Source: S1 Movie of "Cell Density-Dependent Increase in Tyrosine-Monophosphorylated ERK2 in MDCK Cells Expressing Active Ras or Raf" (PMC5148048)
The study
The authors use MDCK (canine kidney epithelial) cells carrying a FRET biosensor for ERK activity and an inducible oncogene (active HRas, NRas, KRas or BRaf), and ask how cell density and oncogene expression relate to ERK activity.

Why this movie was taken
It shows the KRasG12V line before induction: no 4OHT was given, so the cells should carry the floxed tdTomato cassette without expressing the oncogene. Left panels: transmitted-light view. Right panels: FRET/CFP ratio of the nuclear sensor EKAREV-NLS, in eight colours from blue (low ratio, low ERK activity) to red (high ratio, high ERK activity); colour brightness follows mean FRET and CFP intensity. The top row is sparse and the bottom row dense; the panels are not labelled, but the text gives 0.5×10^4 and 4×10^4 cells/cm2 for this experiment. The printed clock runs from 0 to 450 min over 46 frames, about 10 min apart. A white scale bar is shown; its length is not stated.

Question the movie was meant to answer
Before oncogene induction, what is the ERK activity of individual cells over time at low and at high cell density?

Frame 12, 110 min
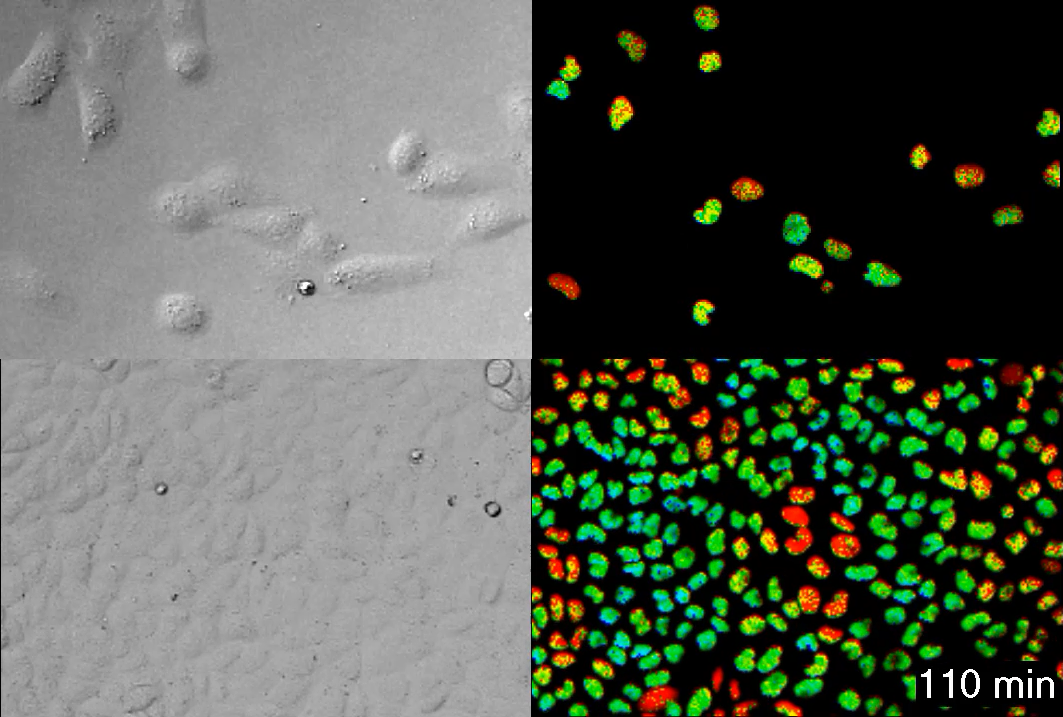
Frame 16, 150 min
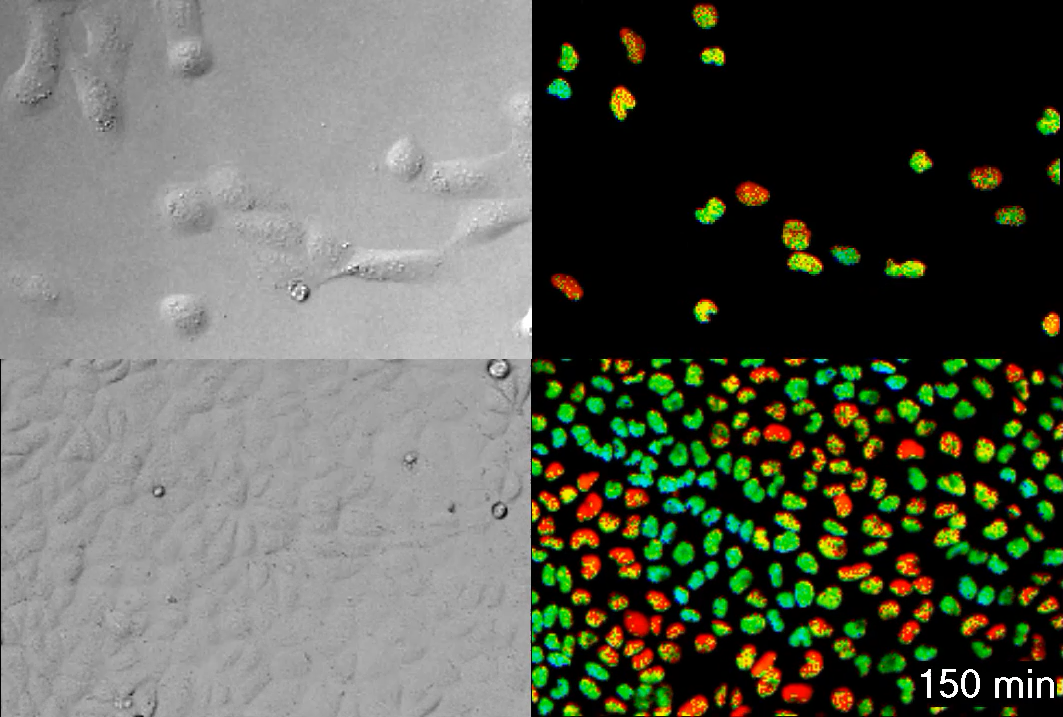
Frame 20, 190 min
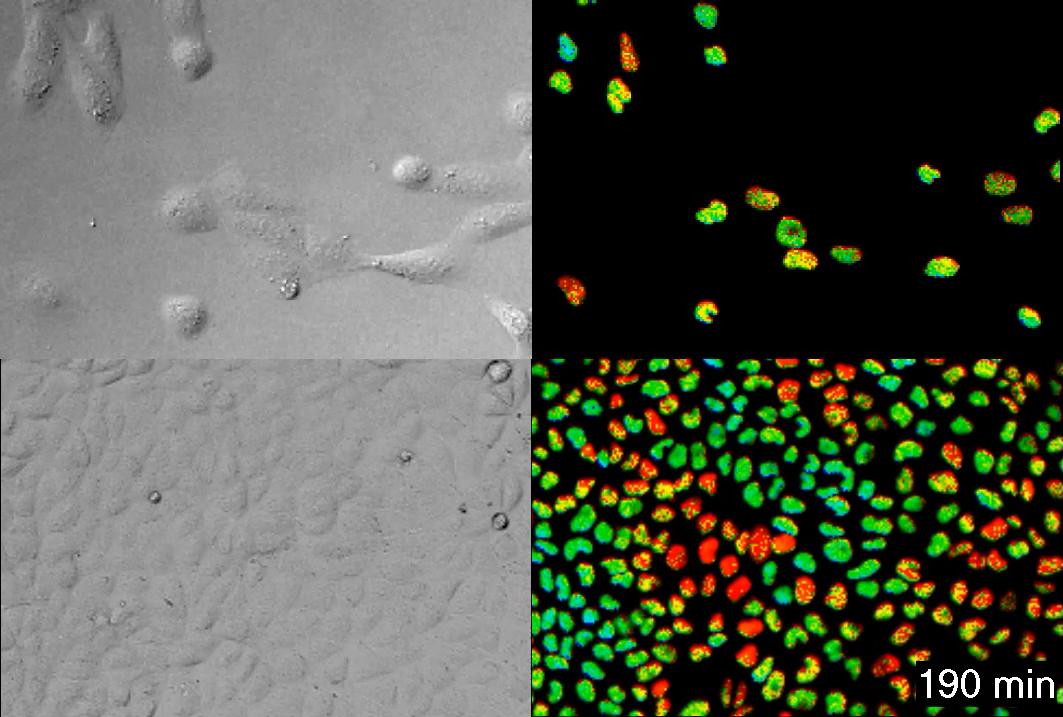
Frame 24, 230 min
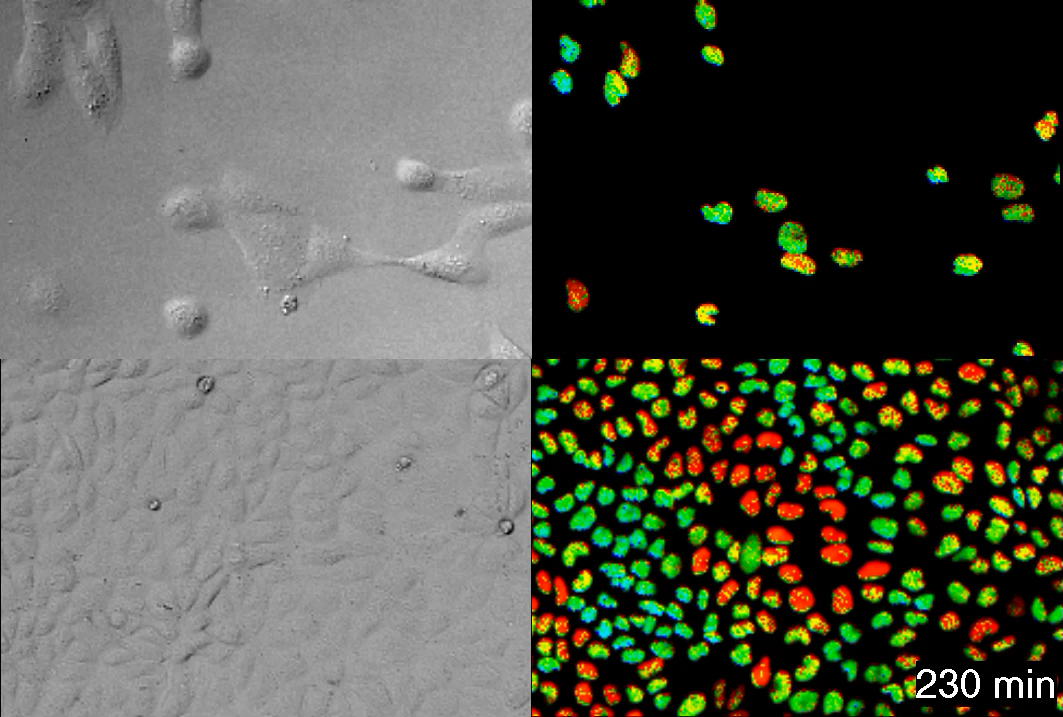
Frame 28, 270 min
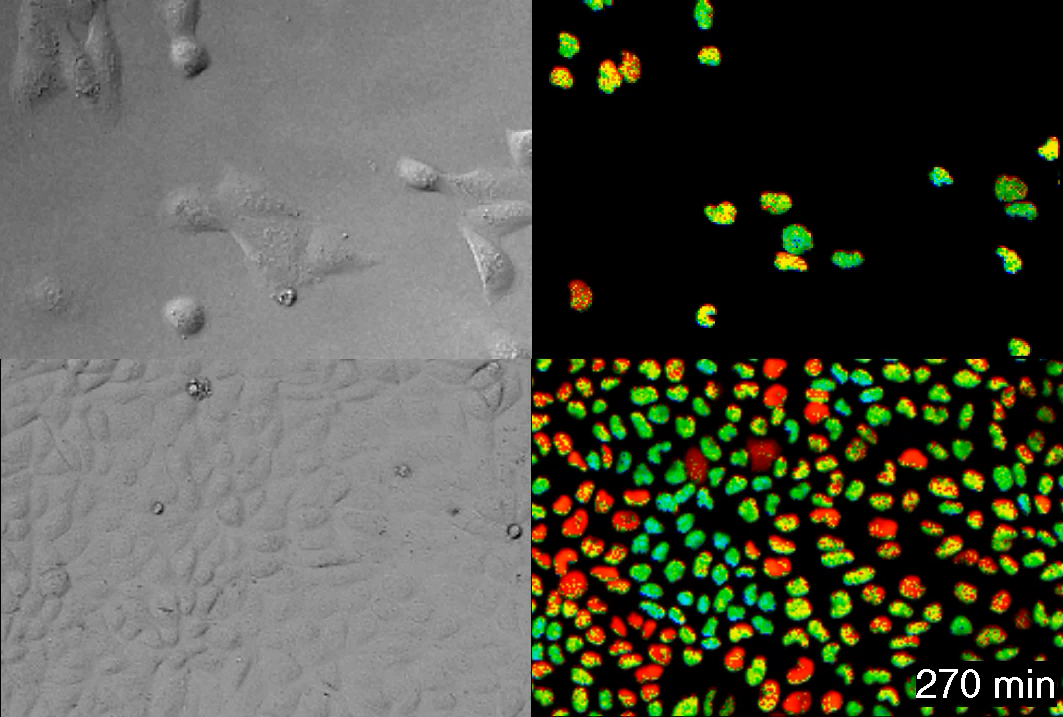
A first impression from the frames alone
Uninduced dense sheet carries repeated ERK waves, about two hours apart, entering from the same side. Seen: cells at the left or lower-left edge fire at about 90-110 min and again by 230 min. Each time a front of high-ratio nuclei moves inward at roughly one cell per 10 min and leaves low nuclei behind, and central cells fire at about 180-210 and again at 290-310 min. Nuclei hardly move. Known: MDCK ERK waves in other work need EGFR ligands. Inference: either a stable pacemaker outside the view or a sheet-wide recovery time sets the rhythm. The background describes density-dependent activity levels, not a directed, repeating wave, so a population mean would hide it.

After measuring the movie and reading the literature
Uninduced dense sheet carries repeating ERK waves
In one crowded kidney-cell sheet whose oncogene is switched off, waves of ERK signalling cross mainly the left two-thirds of the view about every two hours from the lower left while the cells creep the opposite way, a behaviour already described for spontaneous waves in these cells.

Before the oncogene is switched on, this crowded MDCK sheet is not quiet. Bands of nuclei with high ERK signal cross it repeatedly. I segmented about 260 dense nuclei per frame, turned display colour into a level and tracked them.

The limits first. This is one field. A rhythm significant in the single cell is present in 62 of 104 long tracks, 48 of 67 at left and centre but 14 of 37 at right. The right third is only weakly directed, and direction is lost after about 360 min as the sheet reddens. No inhibitor, parental line or replicate is available, so the cause is untested.

Within those limits the wave is clear. The mean autocorrelation peaks at 110-120 min and the fitted period is 116 min. In the left two-thirds, 315 of 391 cell pairs lag in the direction of travel and 66 against. A plane wave explains the phases with coherence 0.65, against at most 0.28 when positions are shuffled. It runs from lower left to upper right at about 2.1 px/min and survives removal of mitotic or very red tracks. The reader's times are about right: the lower-left edge peaks at 110 and 240 min.

The reader's 'nuclei hardly move' is wrong. All 104 long tracks drift against the wave, by 48 px on average, while the sparse field stays still. In 142 of 175 tracks nuclei step against the wave when ERK is high; reflected-field controls give no correlation.

This behaviour is described already. A review states that MDCK sheets show self-organised 'spontaneous' waves far from a wound, and that cells migrate against them. Another paper shows that MDCK waves depend on EGFR ligands; that mechanism is borrowed, not shown here. A shared recovery time is slightly favoured over an outside source, which remains possible.

The source paper cites this movie to say that pulses are suppressed at high density. Its heatmap does contain pulses in dense cells, but without position, so the wave cannot be read. In the one induced dense field, S2, no wave is found, though S1's own wave degraded to S2-like conditions would be. The induced heatmap also shows steady rows. That contrast is the only possibly new point, with one field on each side. Overall: real and clear, biologically ordinary, and a caution that 'suppressed' in the paper does not mean silent.

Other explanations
1) Pacemaker or free edge beyond the lower-left view. For: same entry side for three fronts, all cells drift toward that side. Against: independent fronts at right, direction fades late. Not excluded, about 0.35; it is a rival for the source, not for the wave.
2) Stage, focus, illumination or splicing artefact. Against: fronts travel, no duplicated frames, sparse field still. For: nuclear brightness covaries with level (r=0.40), unexplained but not able to make a travelling hue. About 0.02.
3) Mitotic nuclei. Against: wave survives removal. About 0.01.
4) Chance alignment. Against: shuffle (0.26-0.28 against 0.65) and pair lags; the shuffle alone destroys all spatial correlation, so the lag sign count is the better test of direction. Under 0.01.
5) Leaky KRas. Against: induced S2 has no detectable wave, though partial leak is not excluded. About 0.03.
6) Expression change or tdTomato bleed-through: too slow or static for a travelling rhythm (inference). About 0.01.

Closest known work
Nearest, opened: PMC6387119 (review). It reports, from its ref 26, that MDCK sheets show a 'tidal wave' from a wound and a self-organised 'spontaneous wave' far from it, with cells migrating against both; and that NRK-52E cells pulse 8-20 times a day with relay by ADAM-cleaved EGF ligands (116 min is about 12 a day). Same: cell type, spontaneous wave, counter-flow. Differs: no wound in view here, and a measured repeat from one side. Left as new: only the numbers for this one field.
PMC8548211 (passages opened): MDCK waves need EGFR ligands; random-direction waves sometimes seen remote from leader cells.
PMC9573968 (passages opened; review): wave and counter-migration, stretch before and contraction after.
PMC7892579 (passages opened): wound waves with counter-flow; notes periodic generation from the edge in other settings.
PMC9499537 (search result only, not opened): ERK waves from apoptotic cells in colon monolayers.
Primary papers (Aoki 2013, 2017; Hino 2020; Boocock 2021) were not found in the open search and were not read.

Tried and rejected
Stage drift as cause of the nuclear flow: sparse field still, flow uneven. Duplicate frames: none. Mitotic source: removed, wave remains. Wave in S2: not detected although S1's own wave, degraded, is. One direction over the whole view: rejected for the right third and after 360 min. Rhythm in every cell: rejected, 62 of 104. Chance coupling of velocity and ERK: reflected-field nulls near zero. Absolute units: bar is 121 px with no stated length.

